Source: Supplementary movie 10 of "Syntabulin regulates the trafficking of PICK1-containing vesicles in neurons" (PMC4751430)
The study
The authors work with PICK1, a membrane-associated protein that binds synaptic receptors and vesicle membranes, and syntabulin, an adaptor that binds kinesin motors. They express tagged versions in COS7 cells and cultured rat hippocampal neurons and film PICK1.

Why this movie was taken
It is one of a set of neuron movies comparing GFP-PICK1 alone with GFP-PICK1 plus full-length syntabulin or a fragment. Here neurons were transfected on day 5 in culture with GFP-PICK1 and myc-tagged Syntabulin-Nt (residues 1-350, with the kinesin-binding and syntaxin-binding domains but not the mitochondrion-binding one), and an axon was imaged live on day 10 in saline with TTX and picrotoxin. Single greyscale panel, 60x objective; bright signal is GFP-PICK1, and the myc-tagged fragment is not visible. The authors treat bright PICK1 spots in axons as PICK1-containing vesicles. One frame every 3 s for 5 min; no clock or scale bar is printed, and the side towards the cell body is not marked.

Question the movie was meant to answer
With Syntabulin-Nt co-expressed, how do PICK1 spots in the axon behave over 5 min: do they stay in place or move, and if so how far and in which direction?

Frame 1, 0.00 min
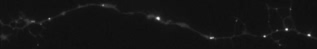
This is a stretch of hippocampal axon, a thin tube packed with microtubules whose plus ends, in axons generally, point away from the cell body. Kinesins carry cargo outward along them and dynein carries it back; vesicles often pause or park between runs. PICK1 dimerises through its curved BAR domain, which binds membrane, and uses its PDZ domain to hold receptors and other partners. Syntabulin is known to link kinesin-1 to syntaxin-bearing vesicles. The Nt fragment keeps the kinesin- and syntaxin-binding parts, so the test is whether it lets PICK1 carriers move, or whether it occupies the motor without gripping that cargo and leaves them stalled. TTX blocks action potentials and picrotoxin blocks GABA-A receptors, so spiking should contribute little to any movement.

At the start, GFP-PICK1 is concentrated in a handful of separate, unevenly spaced spots along the axon, with a weaker pool filling the shaft, its broader swellings and fine side branches. The brightest spot sits beside a faint swelling, in the close-up a compact, slightly elongated body; it could be one large carrier or several vesicles clustered below the resolution limit. A single frame cannot tell parked from moving carriers, and the direction of the cell body is unknown.

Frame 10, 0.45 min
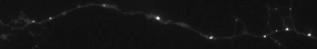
Most PICK1 carriers stay parked, but at least one small one makes a directed run, so the axon has not lost transport altogether. This faint carrier sits at the base of a fine side branch until 0.25 min. It then enters the main shaft, and by 0.40 min it has reached the neighbouring brighter spot on the side toward the axon's brightest spot. By 0.45 min the two overlap, with a faint shoulder on the far side, so it may be passing rather than fusing. A long wait followed by one-way travel along the shaft fits a motor engaging a microtubule better than diffusion. Kinesin or dynein could be responsible, since the axon's polarity is unknown.

The brightest spot holds its place. Farther along, a paired spot resolves into two bodies that draw close again, which suggests separate carriers jostling at one parking site. Slight shifts of other spots are too small to call transport.

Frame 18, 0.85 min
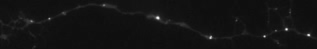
The moving carrier passes the parked spot rather than fusing with it, then stalls at the next swelling. By 0.50 min it has emerged on the far side, still heading toward the axon's brightest spot, and the parked spot keeps its place. The carrier covers most of the gap within seconds, hesitates just short of the swelling from about 0.60 to 0.70 min, and is indistinguishable from the swelling's own spot by 0.80 min. That spot now looks slightly brighter, consistent with arrival. Fast movement followed by a stop fits a motor run that ends where the axon widens; local tethering or disorganised microtubules could hold the carrier there, but neither is visible.

In a side branch, a single spot elongates and by 0.80 min resolves into two, one lying nearer the main shaft. Clustered vesicles separating would explain this better than one splitting. The large spots stay parked, and slight shared shifts of those at the branched end probably reflect the axon itself moving.

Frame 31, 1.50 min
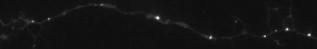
A small PICK1 carrier leaves the swelling and resumes its run in the same direction, toward the axon's brightest spot, so that stop was a pause rather than permanent capture. It emerges by 0.95 min, advances steadily until about 1.20 min, barely moves until 1.40 min, then runs again and by 1.50 min lies just short of the next parked spot. The swelling dims as it leaves, so this is probably the carrier that arrived earlier, though another could have been released there. Repeated one-way runs broken by pauses fit a motor that detaches or stalls and then re-engages.

A much fainter carrier travels the same way on the other side of the brightest body. It appears beside that body from 1.00 min, crosses the adjoining widening by about 1.30 min and is inside the next swelling by 1.50 min, so traffic continues beyond the large parked cargo.

The next parked spot on the first carrier's route shifts slightly the opposite way, to the edge of its swelling, then stops, perhaps a brief motor pull or slack in a tether. In a fine branch at the other end, a faint carrier creeps toward the main shaft and slows. The large, bright PICK1 spots remain parked, so mobility is still confined mainly to small carriers.

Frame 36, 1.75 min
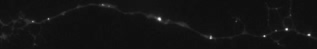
The small PICK1 carrier reaches the next parked spot and appears to pass it, then slows inside the swelling beyond. The two overlap at 1.55 min and a separate spot emerges on the far side by 1.65 min. It advances a little more by 1.70 min, then holds. Because they merged briefly, the parked carrier could instead have been released as the newcomer took its place. Either way one carrier continues in the same direction, and again it stalls where the axon is wide.

The axon's brightest PICK1 body, parked until now, shifts abruptly along the shaft between 1.70 and 1.75 min, away from the small carrier. The adjacent shaft and swellings stay put, so the body itself moved, leaving a faint signal behind it. A motor pull or sudden release from a tether would fit, but one short step does not yet show sustained transport. It does weaken the idea that only small carriers can move. The other large spots remain parked; the paired spot only reorients slightly.

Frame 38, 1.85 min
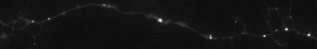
The axon's brightest PICK1 body takes another short step and then pauses, so its movement so far is stepwise rather than a smooth run. It shifts along the shaft in the same direction as before by 1.80 min and nearly holds that place at 1.85 min. The faint signal it left behind stays put and now stands apart as a small separate spot, so some PICK1 membrane was probably left at the old site, or a dim neighbour was unmasked when the bright body moved. A large carrier pulled by a motor against tethers or a crowded shaft could advance in such steps, but relaxation after a tether gave way would look the same.

In the swelling that holds the small carrier, the leading spot barely moves while the trailing one creeps slightly toward it. Both remain stalled there, far slower than the earlier runs. The paired spot stays at its site, its two bodies slightly more distinct, and the other large carriers remain parked.

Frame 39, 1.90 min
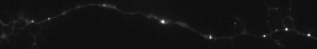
The axon's brightest PICK1 body is moving again after a pause of one interval. Within 3 s it takes another clear step along the shaft in the same direction and reaches the near edge of the adjoining swelling. The small faint spot behind it stays at the old site and the gap widens, so the body is moving within the axon rather than being carried by movement of the whole process.

Repeated one-way steps now favour an intermittently engaged motor over a single tether recoil, although a staged release remains possible. Its direction still cannot be assigned to kinesin or dynein.

The leading small carrier also ends its stall, jumping in the same interval from the middle of its swelling to the far end, where it shows as a distinct spot about to enter the thin shaft. The trailing spot stays behind, so the two are separate carriers that engage motors independently. The paired spot and the other large carriers stay parked.

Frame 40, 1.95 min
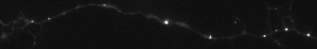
The axon's brightest PICK1 body keeps going without a pause, so two successive intervals now contain clear steps in the same direction, the nearest it has come to a sustained run. It advances by roughly its own apparent width and covers the faint widening of the shaft that lay just ahead. The small spot it left behind stays at the old site as the gap grows. Elastic recoil should slow as tension is spent, so undiminished steps make tether release less likely and favour a motor, or several sharing a large load. The body also looks rounder, perhaps because clustered vesicles have reoriented or drawn closer; focus could contribute.

The leading small carrier has left its swelling and entered the thin shaft, advancing at the same brisk pace as in the previous interval and in its original direction. A swelling therefore delays this cargo without holding it for good. The trailing carrier remains inside. The paired spot and the other large carriers remain parked.

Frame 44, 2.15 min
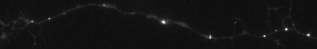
The axon's brightest PICK1 body stops and then reverses, so its run does not become sustained outward or inward transport. It holds until 2.00 min, steps back by 2.05 min toward the faint spot it left behind, then creeps a little farther. That spot stays put, and the body's retreat uncovers the faint widening it had covered. An opposing motor could have taken over, but a large step followed by slowing would also fit elastic recoil after the forward motor let go. The body lengthens slightly, as if clustered vesicles were being pulled apart or turned.

The leading small carrier runs quickly along the thin shaft toward this body until 2.05 min, then stalls there, so stalls are not confined to wide regions. In a fine side branch near the other end, a faint carrier creeps, then steps toward the shaft by 2.15 min. The paired spot and other large carriers stay parked.

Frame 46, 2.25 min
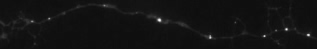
The axon's brightest PICK1 body keeps backing up, turning its reversal into directed movement that regains much of the ground it had gained. It takes a clear step by 2.20 min and a somewhat smaller one by 2.25 min, roughly halving its distance to the faint spot that still marks its old site. Because it sped up again after the earlier creep, simple recoil now fits less well, and an opposing motor is more likely. Staged release of tension remains possible. Its retreat leaves the weakly labelled widening fully exposed, so little bright PICK1 stayed there.

The small carrier stalled in the thin shaft starts again, slowly by 2.20 min and faster by 2.25 min, in its original direction. It and the bright body now approach each other, so this stretch supports movement both ways. In the fine side branch, the faint carrier slows as it reaches the junction with the main shaft. The paired spot and other large carriers remain parked.

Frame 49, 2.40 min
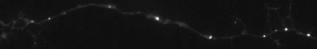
The small PICK1 carriers now do most of the travelling, and a carrier that had been parked has joined them. In the swelling on the small carriers' route, the trailing spot moves steadily toward the brightest body, slowing slightly by 2.40 min. The swelling's outline holds still, so the carrier is moving within it. This looks like a motor engaging after a long wait, and shows that a wide region does not hold cargo permanently. The carrier ahead of it in the thin shaft stalls until 2.35 min, then steps on in the same direction. A third, much fainter one runs up the shaft behind the swelling.

The faint carrier from the fine side branch enters the main shaft by 2.30 min and turns away from the brightest body, then slows short of the end spot. It therefore travels in the same direction along the axon as the other three.

The brightest body moves against this traffic, creeping and then stepping back until it overlaps the faint spot at its old site; fusion cannot be judged. The paired spot's two bodies rotate and close up in place, while the other large carriers stay parked.

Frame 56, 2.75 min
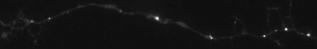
The trailing PICK1 carrier now leaves its swelling, so a long wait in a wide region again ends in a run toward the brightest body. It advances steadily through 2.60 min, crossing into the thin shaft, then slows to a creep by 2.75 min. The swelling dims, so most of its punctate PICK1 went with the carrier. A motor run followed by stalling just past the narrowing would fit; crowding or a weakly engaged motor could cause the slowdown. As it leaves, the much fainter carrier behind completes its run up the shaft and enters the same swelling by about 2.70 min, so this wide stretch keeps exchanging cargo. A spot farther back creeps the same way, much more slowly.

The carrier ahead crosses the widening beside the brightest body and reaches that body's flank by 2.65 to 2.70 min, where it lingers as a shoulder. Whether it will fuse, stop or pass cannot yet be told.

The brightest body stays parked at its old site, so its excursion produced almost no net displacement. The paired spot reorients and resolves into two bodies without leaving, and the other large carriers stay put.

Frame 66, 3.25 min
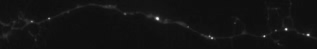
A small PICK1 carrier emerges on the far side of the brightest body, so the one-way traffic continues past it. It appears there from about 2.90 min, lies in the adjoining widening at 2.95 min, crosses the next swelling quickly and reaches its exit by 3.20 min, then slows. It is probably the carrier that had reached the body's near flank minutes into its journey, although release of a different carrier cannot be excluded. The brightest body does not move, so large parked cargo probably leaves the microtubule route open.

Another faint carrier leaves the far end of that next swelling from 2.85 min, moves slowly until 3.00 min, covers most of the thin shaft by 3.10 min, then creeps to a stop just short of the paired spot. It left before the first one crossed the swelling, and a faint spot had been waiting inside, so it is a separate carrier.

The trailing carrier speeds up until 2.95 min, drops back slightly, then stalls in the thin shaft with small back-and-forth shifts, perhaps tethered or held by opposing motors. The paired spot's bodies separate, then draw slightly closer. The brightest body and the other large carriers remain parked.

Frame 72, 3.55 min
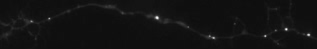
The trailing PICK1 carrier now reverses in the thin shaft, so its earlier jitter has become a small net retreat toward the swelling it left. It creeps back, takes a clearer step by 3.35 min, edges back again by 3.45 min and then holds. This makes a fixed tether less likely and favours opposing motors, though elastic pullback remains possible. It also dims, through defocus or loss of PICK1 membrane, which cannot be separated here.

The paired spot's bodies first close up, then the brighter one moves off along the main shaft from 3.40 to 3.55 min, away from the brightest body, while its partner stays put. The gap grows over three successive intervals, so this looks more like the start of a short directed run than jostling, in the direction most small carriers took. Whether it will detach fully is not yet clear.

The faint carrier at the exit of the swelling beyond the brightest body stalls there. The brightest body and the other large carriers stay parked.

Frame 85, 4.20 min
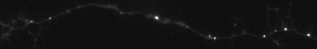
A small PICK1 carrier that had been waiting beside the bright spot at the axon's far end now passes it, another long stall that ends in one-way movement. It keeps its place until about 3.80 min, edges closer by 3.90 min, overlaps the large spot at 4.00 min and shows as a shoulder on the far side at 4.10 min. At 4.15 min it is a separate spot well beyond, close to the end of the imaged stretch, and by 4.20 min it is gone, so it has probably travelled out of view. It is the carrier from the fine side branch that slowed here earlier. The large spot stays put, which again suggests that parked cargo leaves the microtubule route open.

The brighter body of the paired spot advances until about 3.70 min, then edges back and forward with a small loss of ground, fitting a motor that stalled or cargo still tethered. Beyond it a very faint carrier appears in the thin shaft at 3.90 min, steps on by 3.95 min, waits until 4.15 min and advances again by 4.20 min, in the same direction as the other runs. The brightest body and the other large carriers remain parked.

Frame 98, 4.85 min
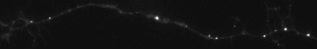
A small PICK1 carrier leaves the swelling on the small carriers' route and appears to pass the carrier stalled in the thin shaft. Very faint, it moves out of the swelling's far end after 4.20 min, overlaps the stalled carrier around 4.40 min, shows on the far side by 4.50 min and keeps advancing toward the brightest body through 4.85 min. The stalled carrier keeps its place and brightness, so passing is more likely than exchange, and the stall does not reflect a blocked track. The faint carrier beyond the paired spot waits in the thin shaft until about 4.75 min, then moves on the same way.

The brighter body of the paired spot resumes its retreat, creeping away from the brightest body in very short steps, pausing around 4.65 min and then edging on, while its partner stays put. The gap grows by nearly half, so this is real separation within the axon. Such slow, one-way advance, far below the speed of the small carriers' runs, would fit a motor working against a tether or drag, or a slow yielding of the attachment; neither is visible.

The faint carrier at the exit of the swelling beyond the brightest body shifts back by 4.50 min, forward by 4.65 min and back again, with little net progress, probably held between opposing pulls or a loose tether. The brightest body and the other large PICK1 carriers remain parked.

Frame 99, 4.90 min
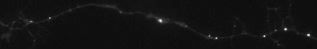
The axon's brightest PICK1 body sets off again after about two and a half minutes parked, so its return to the old site was a long pause rather than permanent capture. Within one 3 s interval it jumps slightly more than its own apparent width, reaching the near edge of the adjoining swelling. This is the direction of its first excursion and of most small-carrier runs. The swelling and the spots around it hold still, so the body moved within the axon.

A faint spot is again exposed at the old site, which suggests that a small PICK1-bearing structure is anchored there and does not travel with the body. The body is also drawn out slightly toward its rear, which could mean a motor pulling a clustered or tethered cargo. An abrupt start after such a wait fits motor engagement, but one step could also be tether release. The paired spot and other large carriers remain parked.

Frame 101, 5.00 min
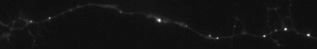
The axon's brightest PICK1 body reverses almost at once, so its abrupt start at 4.90 min has not become a run in the frames available. It creeps back toward its old site in two small, similar steps and draws clear of the adjoining swelling while the faint spot at the old site stays put. A fast jump followed by a slow return fits elastic recoil after a motor let go or a weakly engaged opposing motor; two steps cannot separate them.

The faint small carrier in the thin shaft keeps advancing toward the brightest body. The brighter body of the paired spot still edges away from its partner, which barely moves. The other large carriers remain parked.

Over five minutes, this axon kept most bright PICK1 carriers in place or confined to short, often reversed excursions, while several small ones made longer runs with pauses, nearly all in one direction. Syntabulin-Nt therefore coexists with some transport here, but whether it reduces or redirects it needs the GFP-PICK1-alone comparison, and outward versus inward cannot be assigned.

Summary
PICK1 binds membrane through its BAR domain, and its spots are taken to be vesicles that microtubule motors can carry. In this axon, most bright PICK1 carriers stayed near their sites for five minutes while several faint ones travelled. One small carrier left a side-branch base after 0.25 min, passed a parked spot and paused in a swelling. It, or a carrier released there, moved on in the same direction, left a second swelling at 1.90 min and reached the brightest body by about 2.70 min; a small carrier emerged on the far side from 2.90 min. A second left that swelling at about 2.50 min, stalled after 2.95 min and backed up slightly. A much fainter one ran into the same swelling from 2.15 to 2.70 min, and one ran out past the stalled carrier after 4.20 min. Another came from a side branch, passed a parked spot near the far end at about 4.00 min and ran on toward the end of the imaged stretch. The brightest body stepped forward from 1.75 to 1.95 min, returned by 2.40 min, then jumped at 4.90 min and partly retreated. One member of the paired spot moved off slowly from 3.40 min. Runs, pauses and reversals suggest intermittent motor engagement working against tethers or opposing motors, none of which is visible.

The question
The movie answers this partly. With Syntabulin-Nt present, most bright PICK1 spots stay in place, as the 0.00 and 5.00 min frames show. Small carriers, at least five if every plausible link between runs is accepted, move along the shaft, nearly all in one direction along the axon (0.25–1.75, 1.90–2.75, 2.85–3.25 and 4.20–5.00 min among others). Single runs cross much of the stretch between neighbouring bright spots; if the links past parked spots are right, the first carrier covered nearly half the imaged axon by 3.25 min. The brightest body makes short reversible excursions (1.75–2.40, 4.90–5.00 min), and one paired body separates slowly (3.55, 5.00 min). Distances cannot be given without a scale, nor can outward be told from inward.

Nothing here suggests that the fragment stops PICK1 transport. In the companion GFP-PICK1-alone movie the axon is labelled more evenly and no long run could be picked out, though even labelling and dark display could hide faint carriers. In the full-length syntabulin movie most spots are also parked and one makes a long, stepwise, one-way run. One axon per condition cannot rank them.

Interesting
Small carriers pass parked ones without visibly dislodging them (0.45–0.50, about 4.00–4.15 min, and probably the brightest body at 2.70–2.95 min). Parked cargo may therefore leave microtubule tracks open. I am confident of the first two passages, less of the third, where release of another carrier is possible. Two-colour photoconversion of PICK1 with super-resolution tracking would separate passing from exchange.

The brightest body leaves a faint spot at its old site and twice returns toward it (1.75–2.40, 4.90–5.00 min). This could mark an anchoring site with an elastic tether, or opposing motors. The excursions are clear, the mechanism uncertain. Acute inhibition of dynein or kinesin-1, actin disruption, and labels for presynaptic scaffold and mitochondria would help to distinguish these.

Small carriers often stall in swellings, though also in thin shaft, and one swelling was used in turn by several (1.55–4.20 min). In young cortical axons, synaptic vesicle precursors and active-zone transport vesicles share pause sites and pause more where another vesicle is present [PMC3103415], so PICK1 carriers might use similar sites. Confidence is moderate, since few carriers were followed. Imaging PICK1 with microtubule, syntaxin and synaptic vesicle markers, relating pause time to swellings and to resident cargo across many axons, would test this.

